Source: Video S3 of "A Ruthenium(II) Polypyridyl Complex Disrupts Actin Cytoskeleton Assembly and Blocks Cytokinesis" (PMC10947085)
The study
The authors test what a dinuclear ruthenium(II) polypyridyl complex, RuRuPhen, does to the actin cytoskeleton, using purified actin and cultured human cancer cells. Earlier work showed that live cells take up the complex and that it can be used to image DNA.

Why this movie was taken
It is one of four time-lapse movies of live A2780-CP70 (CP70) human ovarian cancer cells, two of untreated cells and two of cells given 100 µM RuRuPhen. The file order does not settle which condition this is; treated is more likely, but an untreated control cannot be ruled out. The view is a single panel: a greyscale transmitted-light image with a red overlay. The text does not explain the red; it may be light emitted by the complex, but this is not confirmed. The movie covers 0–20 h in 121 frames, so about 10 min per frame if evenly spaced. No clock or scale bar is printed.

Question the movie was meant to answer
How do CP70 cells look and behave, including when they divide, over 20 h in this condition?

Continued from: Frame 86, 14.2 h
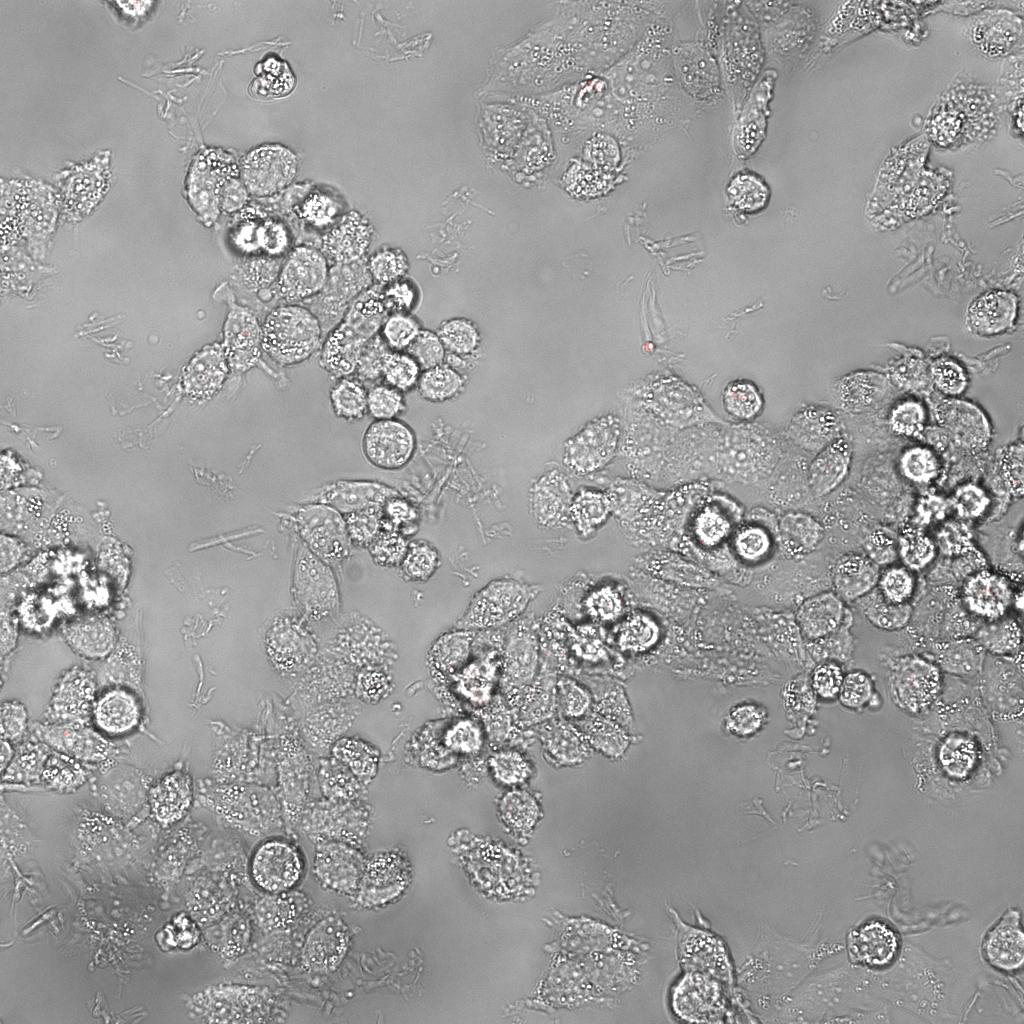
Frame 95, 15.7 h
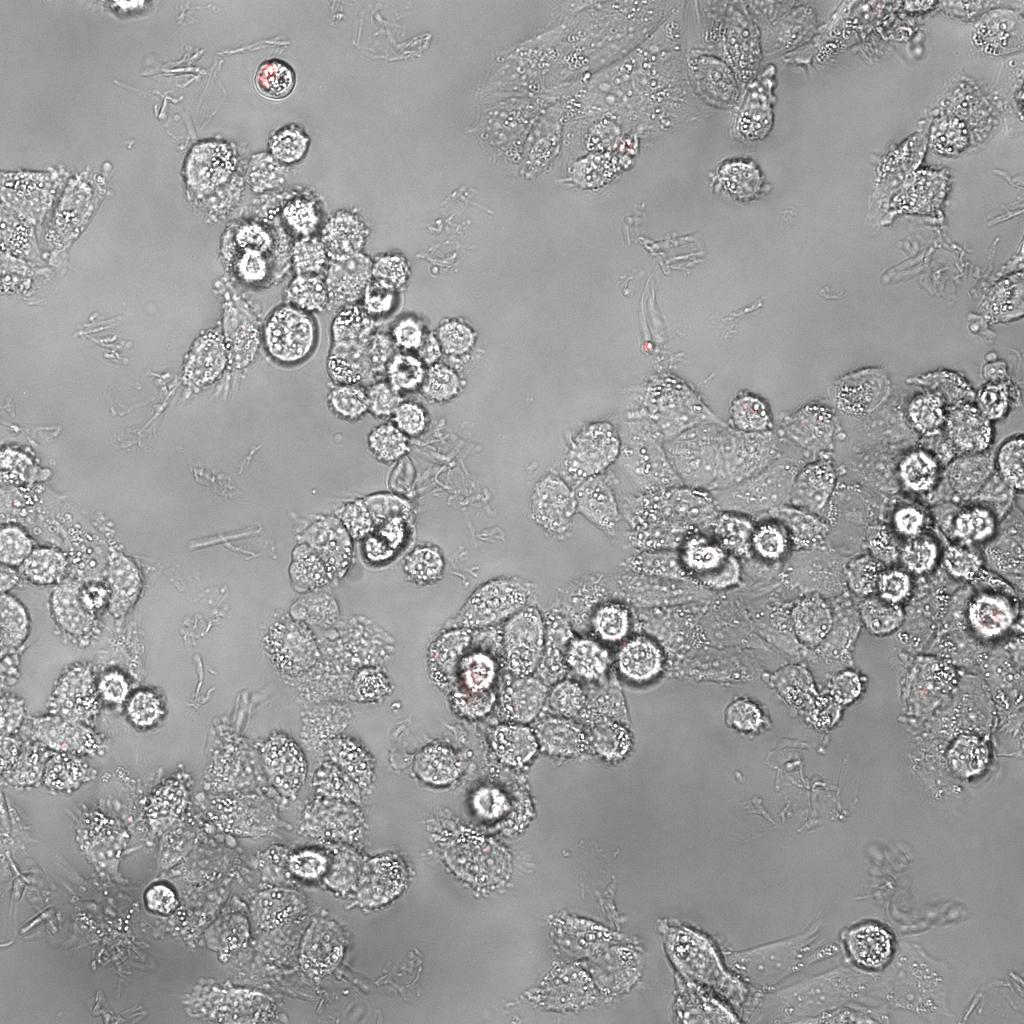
Most cells still have a working division machinery, while the isolated top cell probably passes into late-stage death. From 15.0 h overlay signal persists over one side of it, and its lobes give way to a small smooth sphere, perhaps because a failing membrane lets it swell. If the signal is the complex, it could be entering and binding DNA; related dinuclear complexes hardly emit in water but glow on DNA (PMC4298790). Dead-cell autofluorescence or a stuck particle could look similar, so this does not show uptake by healthy cells.

The large sphere below the central chain is two cells by 14.7 h, and the lower-left sphere elongates, then is a pair by 15.0 h. A spindle-shaped cell below the chain rounds by 14.7 h and splits by 15.2 h. Two rounded cells higher in the chain each divide by 15.3 h, but a larger one stays round for over an hour, perhaps delayed in mitosis.

A bright refractile clump leaves the left-edge sheet, exposing flat cells; it was probably only loosely attached. At the lower margin, the cell that blebbed for hours stops and becomes a smooth, motionless sphere, so its cortex has quietened, by recovery or exhaustion.

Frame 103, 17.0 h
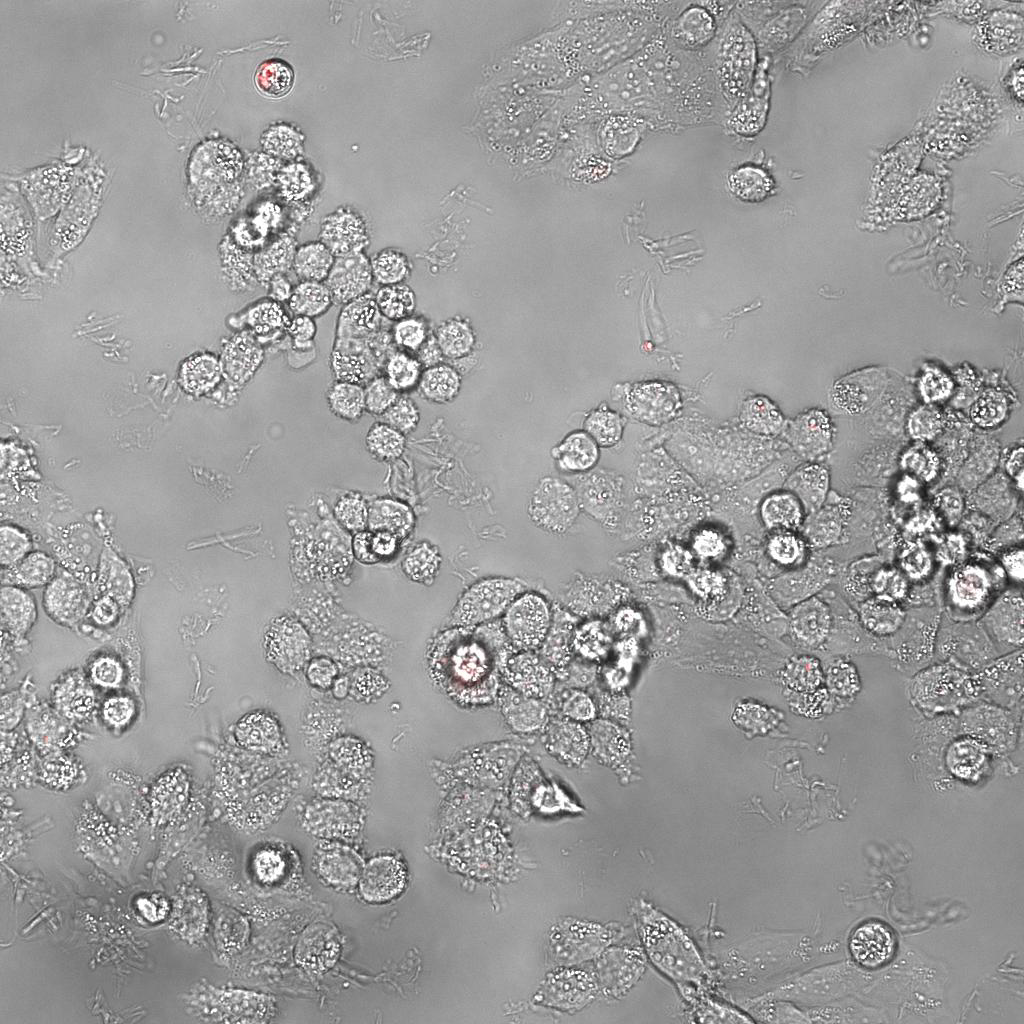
The cells still round up and divide, but the slowest mitosis probably ends in death. The large sphere in the central chain, round since 14.3 h, collapses to an angular body at 16.7 h and then to a bright, crumpled mass shedding clear vesicles at 16.8–17.0 h, with no pair of daughters. In other cells, prolonged mitotic arrest ends in a contest between death and slippage (PMC3006339), and this looks more like death. By contrast, an oval cell left of the right cluster is a smooth sphere at 16.8 h and two cells at 17.0 h, so its furrow closes fast. In the lower-left group a small cell rounds and turns lobed at 16.8–17.0 h, perhaps starting apoptosis.

Adhesion can also recover late. A loose, bright cell near the lower-centre sheet shifts over flat cells, then becomes angular with a pointed process, probably regaining anchorage. The lower-margin sphere, formerly the blebbing cell, stays motionless.

Overlay signal persists over the dead-looking top cell and strengthens over refractile bodies in the compact group and at the edge of the right cluster. Retention by damaged cells is plausible; specks over other cells are also more numerous, but diffuse uptake is not seen.

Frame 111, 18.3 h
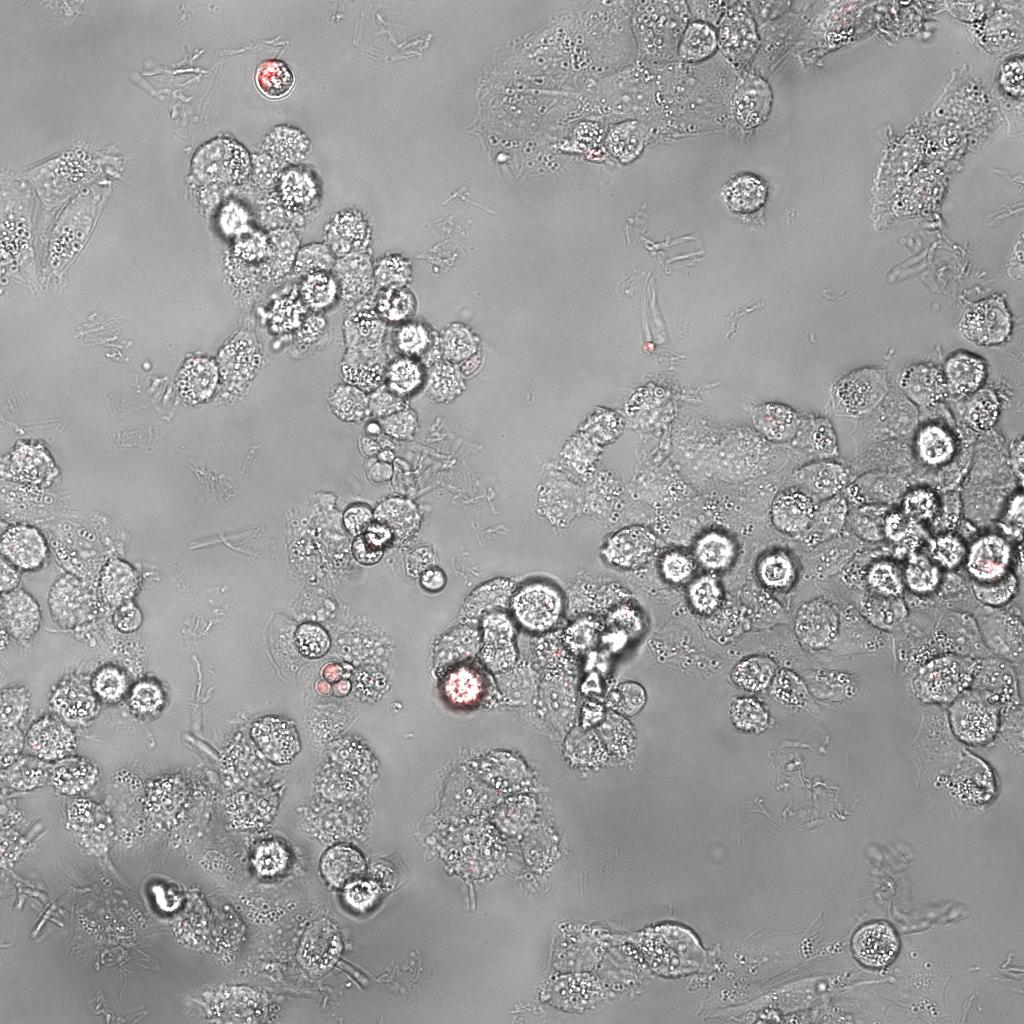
Probable cell death is becoming more widespread, while healthy-looking cells still divide and spread. In the lower-left group, the small lobed cell breaks into a cluster of smooth spheres by 17.2–17.3 h, and these carry overlay signal only from 17.8 h. This fits apoptotic blebbing into bodies whose membranes leak later; if the signal is the complex, it could bind the exposed nucleic acid, though autofluorescence isn't excluded. A rough cell at the tail of the central chain also breaks into small spheres, without clear signal, while a smooth, faint body at the edge of the chain gains a weak glow from about 18.2 h. Signal strengthens over the refractile body in the compact group as it tightens to a sphere, and persists over the dead-looking top cell.

Elsewhere, one cell in that group becomes a large smooth sphere, probably entering mitosis, and the sphere beside the lower-left column appears to divide by 18.3 h. The loose, pointed cell rounds by 17.2 h, then seems to flatten into its island, so its regained anchorage was at first reversible. The lower-margin sphere stays still and unlabelled; after hours of blebbing it is more likely quiescent or dying than arrested in mitosis.

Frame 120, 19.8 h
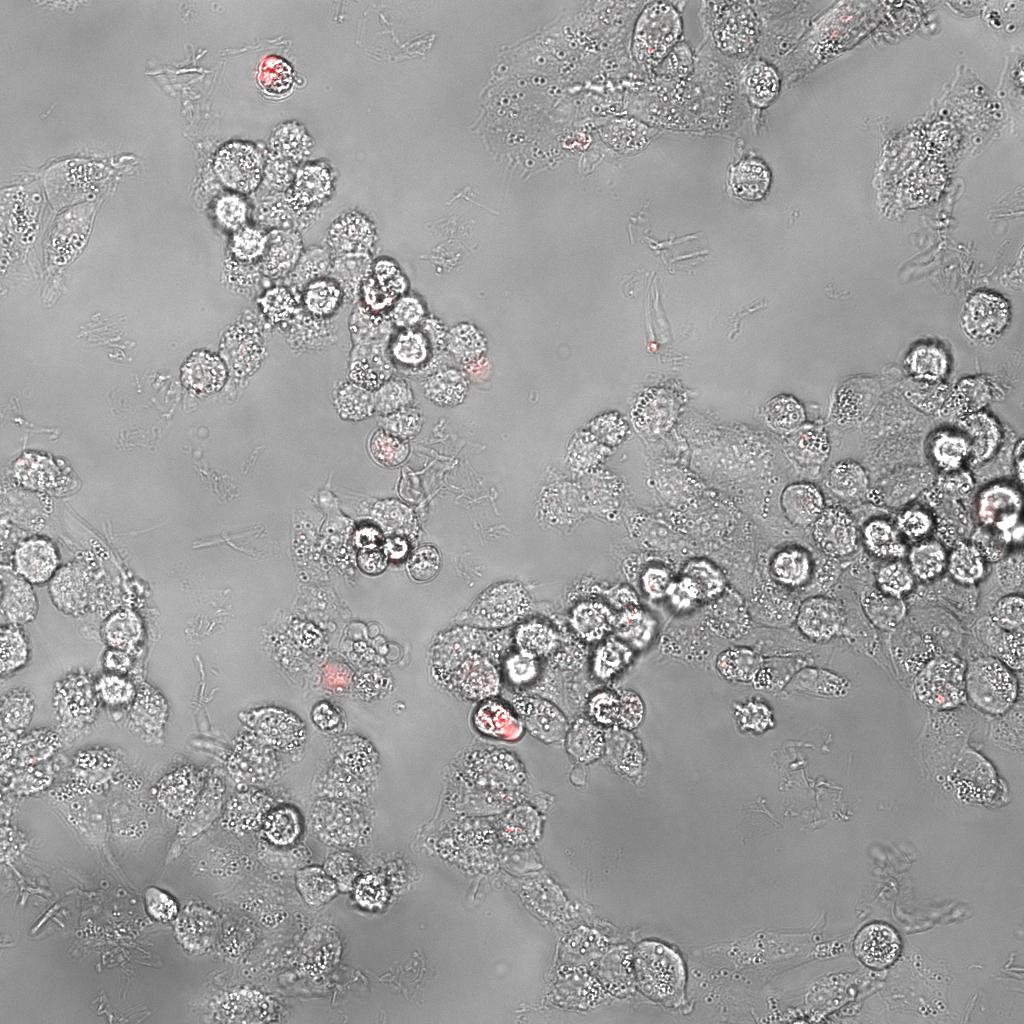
Death and proliferation now run side by side. At the tail of the central chain, the small spheres give way to one smooth body that gains overlay signal from 19.5 h, so its earlier lack of signal was only temporary. A pale, swollen body at the edge of the chain has also filled with signal since 18.3 h, without visible fragmentation first. The lower-left apoptotic bodies merge into one signal-bearing remnant, while a neighbour rounds and turns into clear, unlabelled lobes. Shape change before signal suggests that late membrane failure admits whatever emits it, though autofluorescence remains possible. The labelled body in the compact group becomes lobed, with signal concentrated at one end.

Living cells still remodel their actin. The sphere in the lower-left column appears to divide by 19.3 h, and the flat island below the compact group spreads downward until it meets the bottom island. A cell there has given up its taper and wavers between round and oval without dividing, and the lower-margin sphere stays motionless.

Over nearly 20 h most followed divisions finish, arguing against a general block of cytokinesis; the movie alone can't assign the deaths to RuRuPhen.

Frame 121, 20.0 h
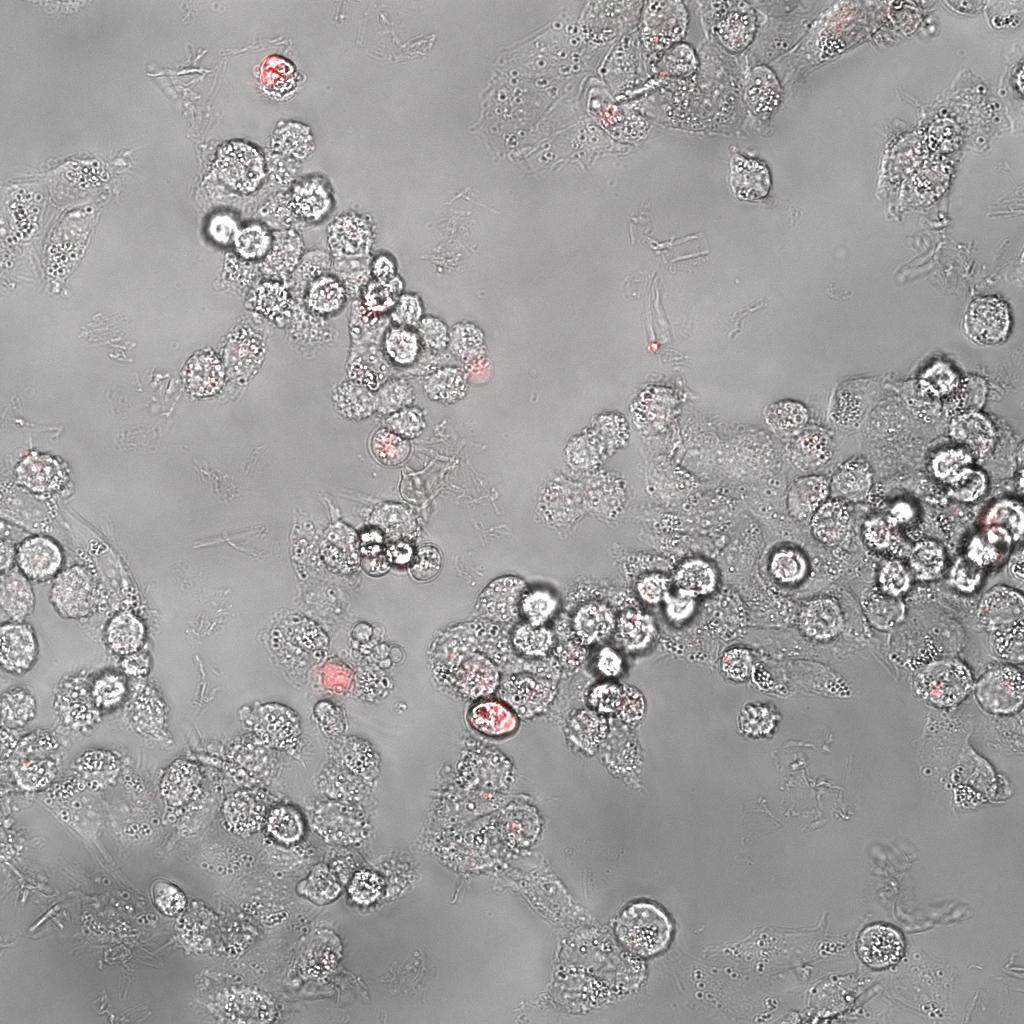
The cells give no new division as the recording ends. The bottom-island cell that has wavered between round and oval becomes a smooth sphere again. Tension in its cortex evidently outweighs adhesion, but it had rounded before without dividing and kept granules massed on one side, so mitotic entry is possible rather than shown. The lower-margin sphere remains motionless and unlabelled.

The labelled body in the compact group changes from lobed to a smooth oval, which fits swelling or bleb collapse in a dying cell. Signal also persists over the lower-left remnant, the tail and edge of the central chain, the refractile body beside the right cluster and the dead-looking top cell. All of them look brighter and broader than ten minutes ago, but the overlay rises over bare substrate in this last frame too, so the step is probably a change of display or background, not sudden entry.

Intact cells show scattered specks rather than a filled cytoplasm or nucleus. Trapping in vesicles or particles on the surface would both look like this, so entry into healthy cells remains unproven.

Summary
CP70 cells cycle between adhered spreading and rounded division, both driven by actin. The picture filed at 0.0 h repeats the 7.7 h one below a thin top strip, and most of the 0.2 h picture is blank or repeats 8.0–8.2 h, so the usable record starts at 0.3 h. From then on, cells release adhesions, round up and furrow, often within 40 min, and this continues past 19 h. Daughters often turn knobbly; some flatten within ten minutes and others stay round for hours. A few cells depart from this: one is rounded for three hours before dividing (3.2–6.3 h), another for over two hours before it crumples (14.3–16.8 h), and one blebs from 4.5 to about 14 h, then turns into a still sphere. Probable death begins at 11.5 h in the isolated top cell, round since the start, and spreads to several sites by 18.3 h.

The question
The movie answers much of it. Most followed divisions give separate-looking daughters (1.3, 4.5, 8.3, 12.8 and 17.0 h), so the actomyosin ring works and there is no general block of cytokinesis. Abscission is not resolved. The condition is probably treated: rods lie on the substrate and dying cells light up here and in one companion movie, whereas sampled bare substrate in the other two, presumably untreated, has no rods, and one of them has no overlay until its last frame. In the presumed controls some daughters also stay round and piled up and a refractile cell also blebs for hours, so neither is specific to treatment. Area covered by cells rises by 13 h from about 44 to 59% here and 44 to 50% in the similar movie, against 42 to 67% and 74 to 91% in the others. That hints at less spreading or growth, but it is one field each with different starting densities, so no cause can be assigned.

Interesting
1. Cells change shape before they gain strong overlay. The top cell is lobed at 11.5 h and clearly labelled from 15.0 h, the lower-left cell at 17.0 and 17.8 h, and the chain-tail cell by 18.3 and 19.5 h. A late membrane leak could admit the complex; related dinuclear complexes hardly emit until they bind DNA (PMC4298790). Two refractile bodies gain signal slowly without fragmenting first, so this is not the only route. Moderately sure of the order; autofluorescence is possible. Test with a caspase reporter, a membrane-impermeant DNA dye and emission spectra, with and without complex.

2. Small overlay spots over cells rise from 2 at 3.2 h to 9 at 9.8 h and 28 at 19.5 h. All lie on cells or debris, not bare substrate. Slow vesicular uptake would do this, but so would particles sticking to cells. Test with an endosome marker and optical sections. The jump at 20.0 h is ignored because the background rises too.

3. Furrowing and respreading are separable. One upper-island pair flattens within an hour (5.5–6.5 h), while two pairs born there by 6.0 h keep a rounded cell for about four hours. Flat neighbours are thus not enough; each cell's own adhesion may decide. Clear observation, guessed cause. Test on patterned fibronectin with paxillin and F-actin markers, treated and untreated.

